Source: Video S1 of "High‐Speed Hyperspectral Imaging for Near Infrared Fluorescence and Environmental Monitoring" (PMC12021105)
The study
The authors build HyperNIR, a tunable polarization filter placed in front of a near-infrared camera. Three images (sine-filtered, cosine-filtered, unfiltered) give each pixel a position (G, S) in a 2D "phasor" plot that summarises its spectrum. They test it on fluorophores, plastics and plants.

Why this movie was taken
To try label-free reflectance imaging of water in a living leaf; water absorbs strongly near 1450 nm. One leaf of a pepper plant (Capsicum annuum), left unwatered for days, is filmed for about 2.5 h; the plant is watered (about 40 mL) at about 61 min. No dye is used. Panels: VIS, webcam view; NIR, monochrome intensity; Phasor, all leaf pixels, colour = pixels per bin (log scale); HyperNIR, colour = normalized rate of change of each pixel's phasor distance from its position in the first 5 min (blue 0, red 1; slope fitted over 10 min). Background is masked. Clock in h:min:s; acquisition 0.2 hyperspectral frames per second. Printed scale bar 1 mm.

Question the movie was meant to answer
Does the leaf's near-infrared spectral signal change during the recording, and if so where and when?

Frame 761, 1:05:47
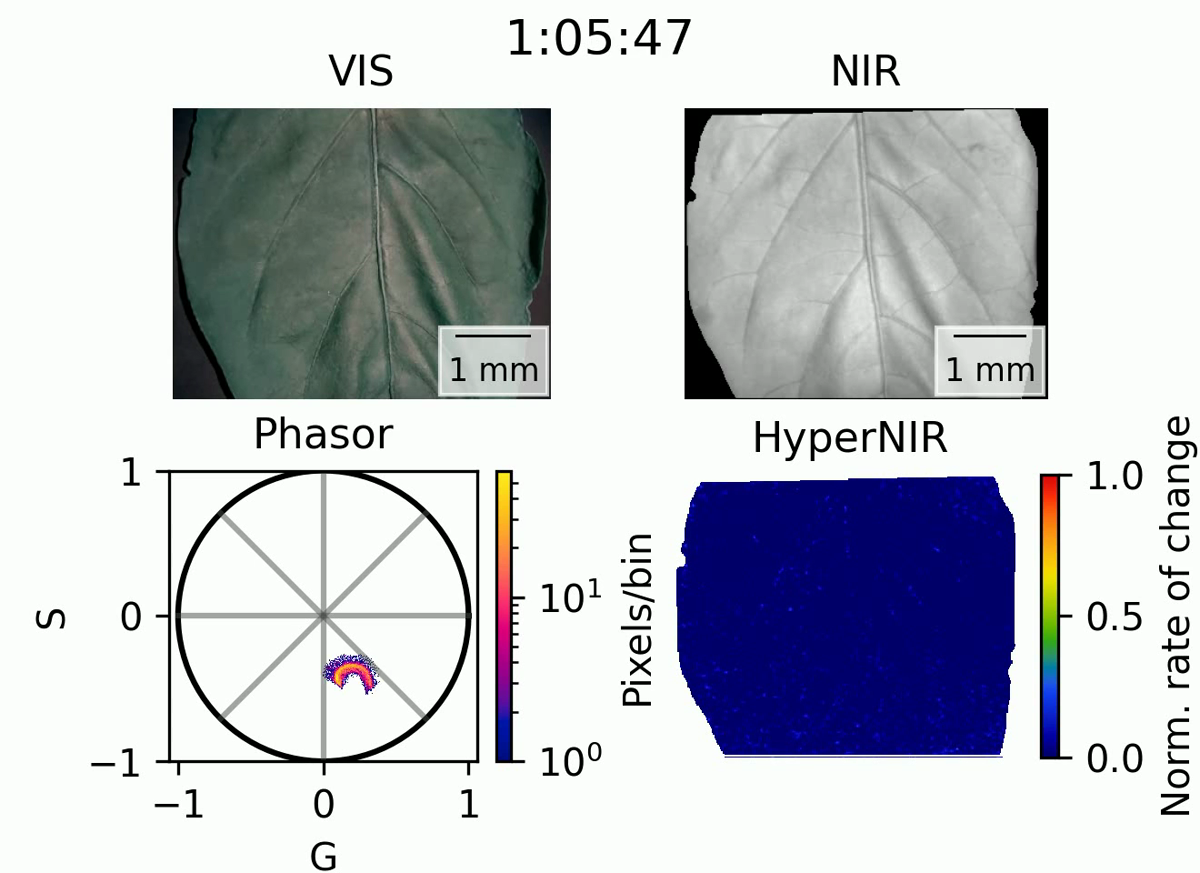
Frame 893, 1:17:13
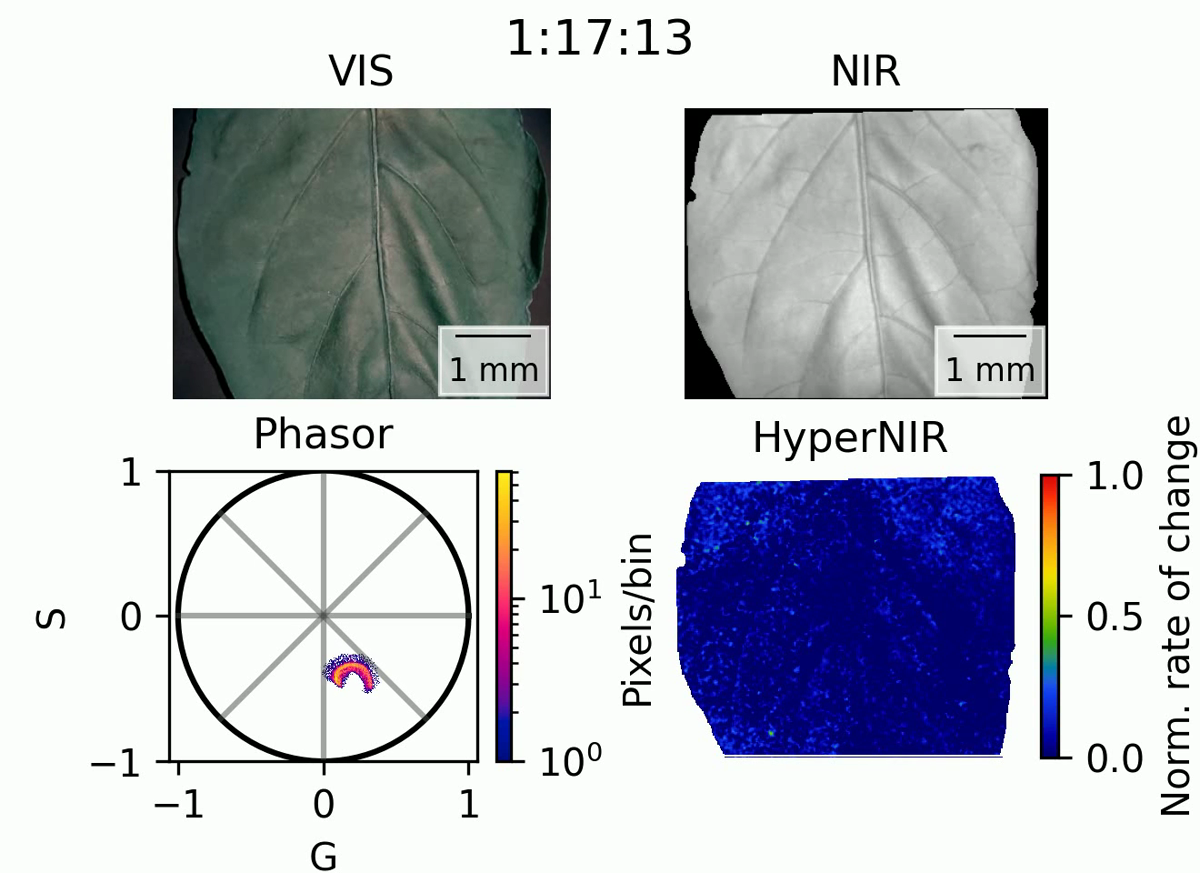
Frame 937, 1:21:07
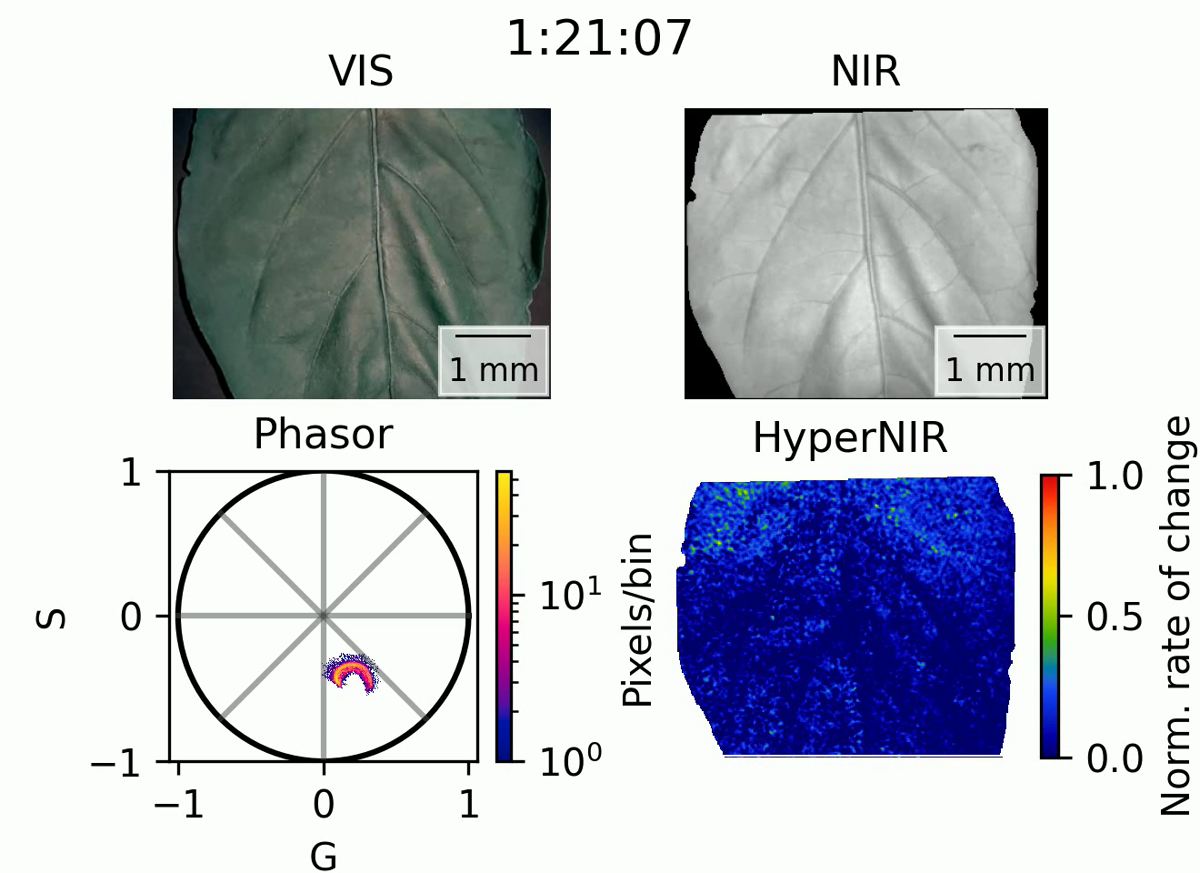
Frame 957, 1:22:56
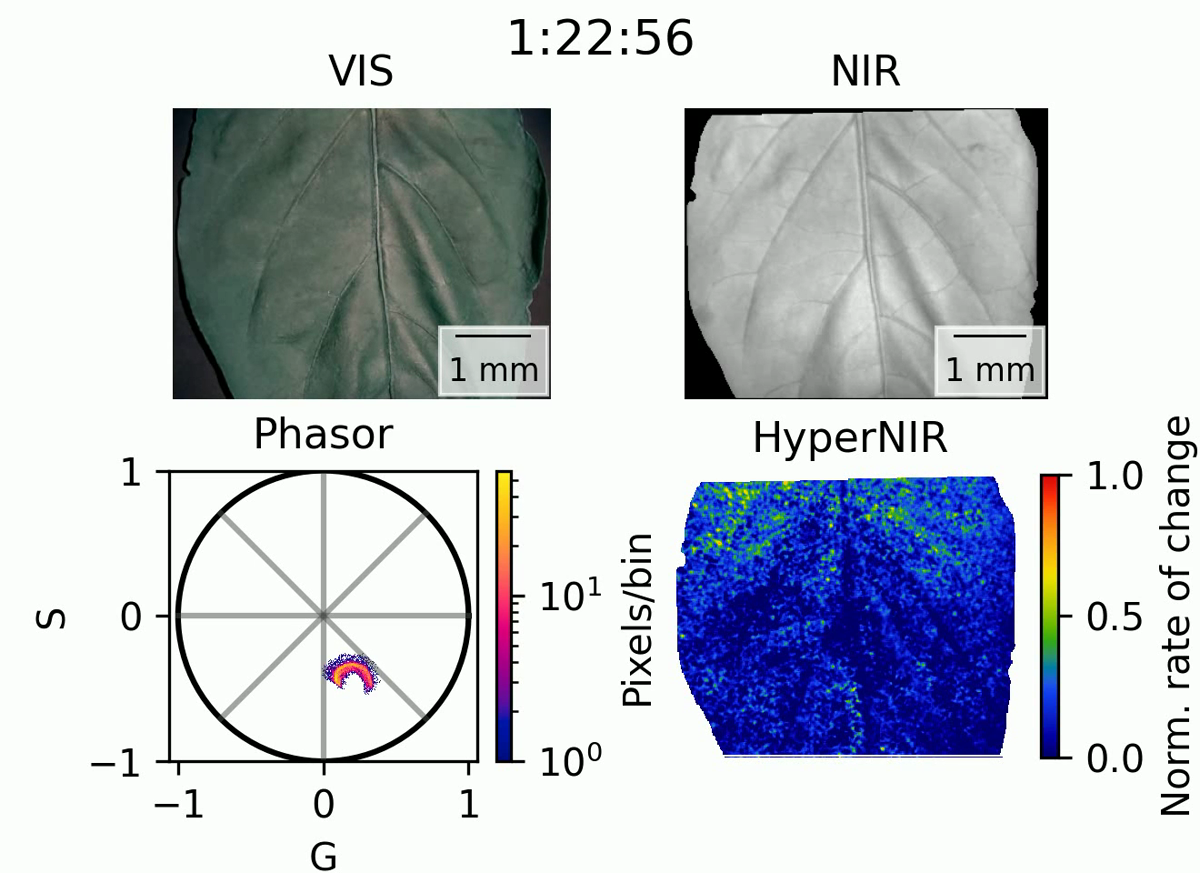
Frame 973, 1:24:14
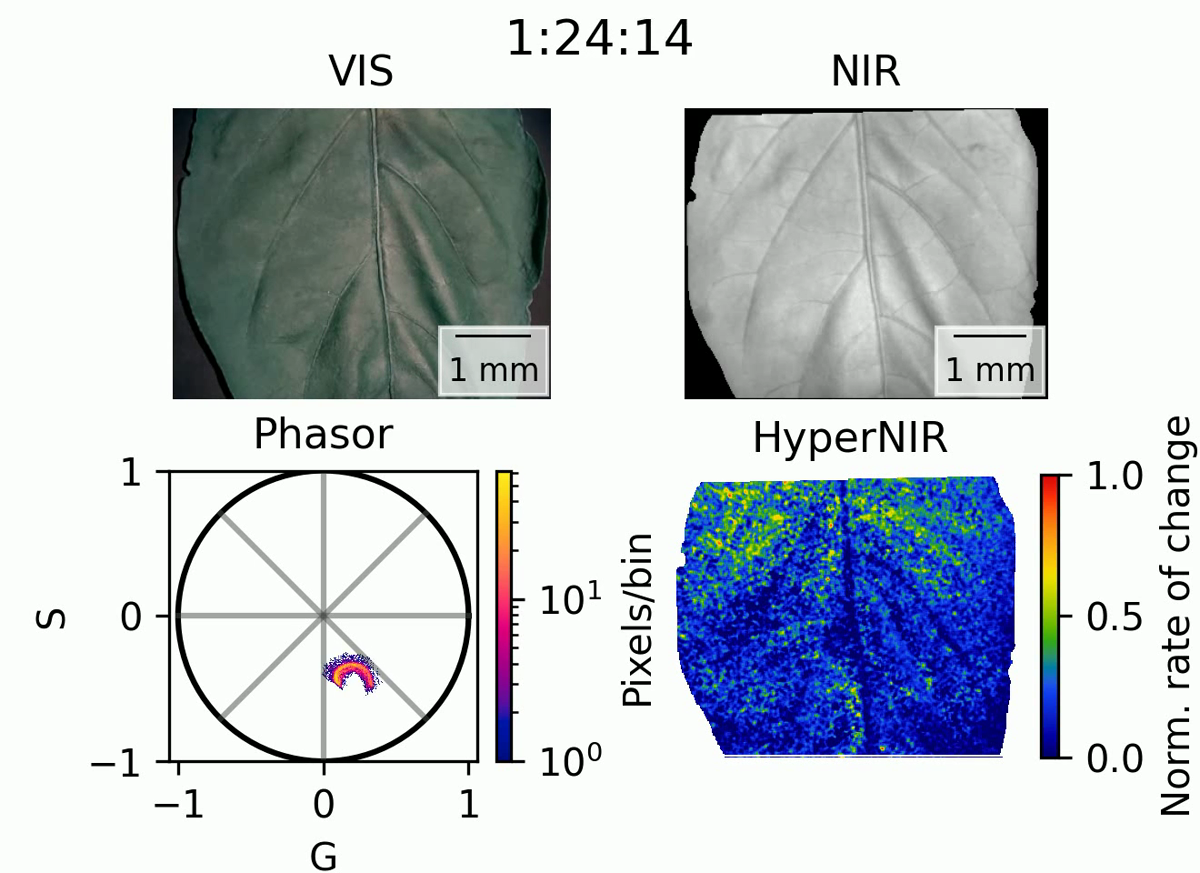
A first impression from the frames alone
The leaf reverses its first-hour drift within about 5–9 min of watering, before the rate map clearly responds. Notes 7–10 record shading that drifts one way until about 1:00, halts, reverses from about 1:06–1:10, and passes its starting state near 1:23–1:26. The rate map is almost silent until about 1:11:30, and its basal acceleration comes as tissue approaches or passes its starting state. Inference: xylem tension eases along the whole vein network and this is the earliest response. The map hides it because it appears to show only growing distance from the starting spectrum. Its base-first order then partly reflects where tissue first passes its starting point, rather than a water front. The halt may begin a minute or two before watering, so coincidence or disturbance while approaching the plant is not excluded.

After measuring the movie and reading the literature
Leaf starts re-expanding minutes after watering
In the one leaf filmed, a thirsty pepper leaf that had slowly drawn in for an hour turned round about 2–5 minutes after its pot was watered, well before the published colour map shows a response, because that map displays only movement away from the leaf's starting state.

This rests on one leaf and one watering. No unwatered plant was filmed, so cause cannot be tested here; the paper's 'control' in Figure S14 is the first hour of the same recording.

The leaf had been dry for days, was filmed for an hour and watered at 61 min. The authors call the next 15 min random fluctuation. The first reader saw the shading reverse, and it does. Taking each block's own drift from 5–45 min, 175 of 183 webcam blocks and 174 of 178 near-infrared blocks run backwards at 66–80 min. Sham windows in the dry hour give 38–71. Whole-leaf shading regains its starting state near 83 min.

This is leaf movement, not lighting. The right margin creeps inward through the dry hour and outward by 66 min; the left margin mirrors it in the webcam. Extrapolating 40–61 min, shading departs at 63.3 min in near infrared and 65.4 in the webcam, and the edge at 65.4 in both. Onset is therefore about 2–5 min after watering, a little before the 5–9 min proposed. Some break-point fits place it earlier, even before watering; they depend on the curve assumed, and I do not rely on them.

The map misses this by definition. It plots growth of an unsigned distance from the first five minutes, on a scale starting at zero. Returning tissue is blank, and the map is darkest at 67.6 min. Figure S15b shows the negative rates in three of three regions, uncommented. Near-infrared brightness put through the same measure falls to a minimum at 80–82 min before rising.

Two parts of the first reader's account fail or weaken. Zero crossing does not explain the base-first order: map onset follows distance from the base (rho 0.70), but zero-crossing time does not, and the two are unrelated. And the spectral drift fades from about 46–50 min, before watering; only the shape turns cleanly afterwards. Xylem tension was never measured.

Coincidence with a room change remains the main rival (about 0.2). Watering as cause: 0.75.

Recovery on rewatering is known in kind; the nearest opened work besides the source is maize vein spacing, recovering over nights. What remains new is the shape reversal within minutes and a correction to how the map's lag is read. A signed measure, referenced to just before watering, on watered and unwatered plants, would decide it.

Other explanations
1. Coincidence: room light, temperature or humidity, or spontaneous stomatal closure. For: spectral drift slows from 46–50 min; retreating blocks are already commoner in the 47–57 min sham window; no unwatered plant. Against: shading and edge follow their 40–58 min forecast to about 61–63 min, then depart in both cameras and accelerate without a break into the large later response. About 0.2.
2. Mechanical disturbance while watering. For: common VIS shift of about 0.1 px at 64–68 min. Against: smooth acceleration, no comparable NIR shift of midrib or notch, the two margins move oppositely. About 0.04.
3. Lamp or camera drift. Against: edge positions move, two cameras agree, opposite-signed shading on flanks of folds. About 0.02.
4. The rate map follows leaf tilt and shape as well as water absorption. For: brightness distance tracks the map's mean with r 0.71–0.95 depending on normalisation and window (smooth curves, so weak evidence). Against: point spectra darken, including at 1450 nm, during a watering run, and G/S are ratios to total brightness. Compatible with the main explanation; unsettled, about 0.4 as a substantial contributor.

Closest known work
Nearest is the source itself, PMC12021105 (opened): S15b holds the negative rates, but the text calls the interval random fluctuation. Left as new: the simultaneous leaf-shape reversal, its 2–5 min timing, and the reason the map hides it.
PMC12050386 (opened): maize inter-vein distance, imaged every 5 min, shrinks in drought and recovers on rewatering. Same kind of signal; recovery reported within two nights, no onset within minutes in the passages read.
PMC5792897 (opened): Monophyllaea hypocotyls shrink slowly and swell about 10 times faster on rehydration, base first. A stem, not a blade.
PMC12855137 (opened): leaf pressure probes every 5 min in tomato and celery; output falls after irrigation, swift turgor recovery discussed; no imaging, no minute-scale onset in passages read.
PMC3793214 (opened): terahertz water content in Arabidopsis; no rewatering onset in passages read.
Rapid turgor regain after rewatering is background knowledge, not tested here. Ten searches found nothing closer; only openly licensed papers were searchable.

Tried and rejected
Quadratic break fits for an exact onset: model-dependent, some before watering; replaced by departure from a linear forecast and local velocity. Block test that zero crossing sets map onset order: no relation. Phasor-cloud centroid: under 0.3 px before watering, too coarse to time the turn, and what it shows is slowing from 45–50 min. Window position (centred, forward, backward): undecided; all give a negative interval of about 15 min. First edge tracker failed on a software option and was replaced.

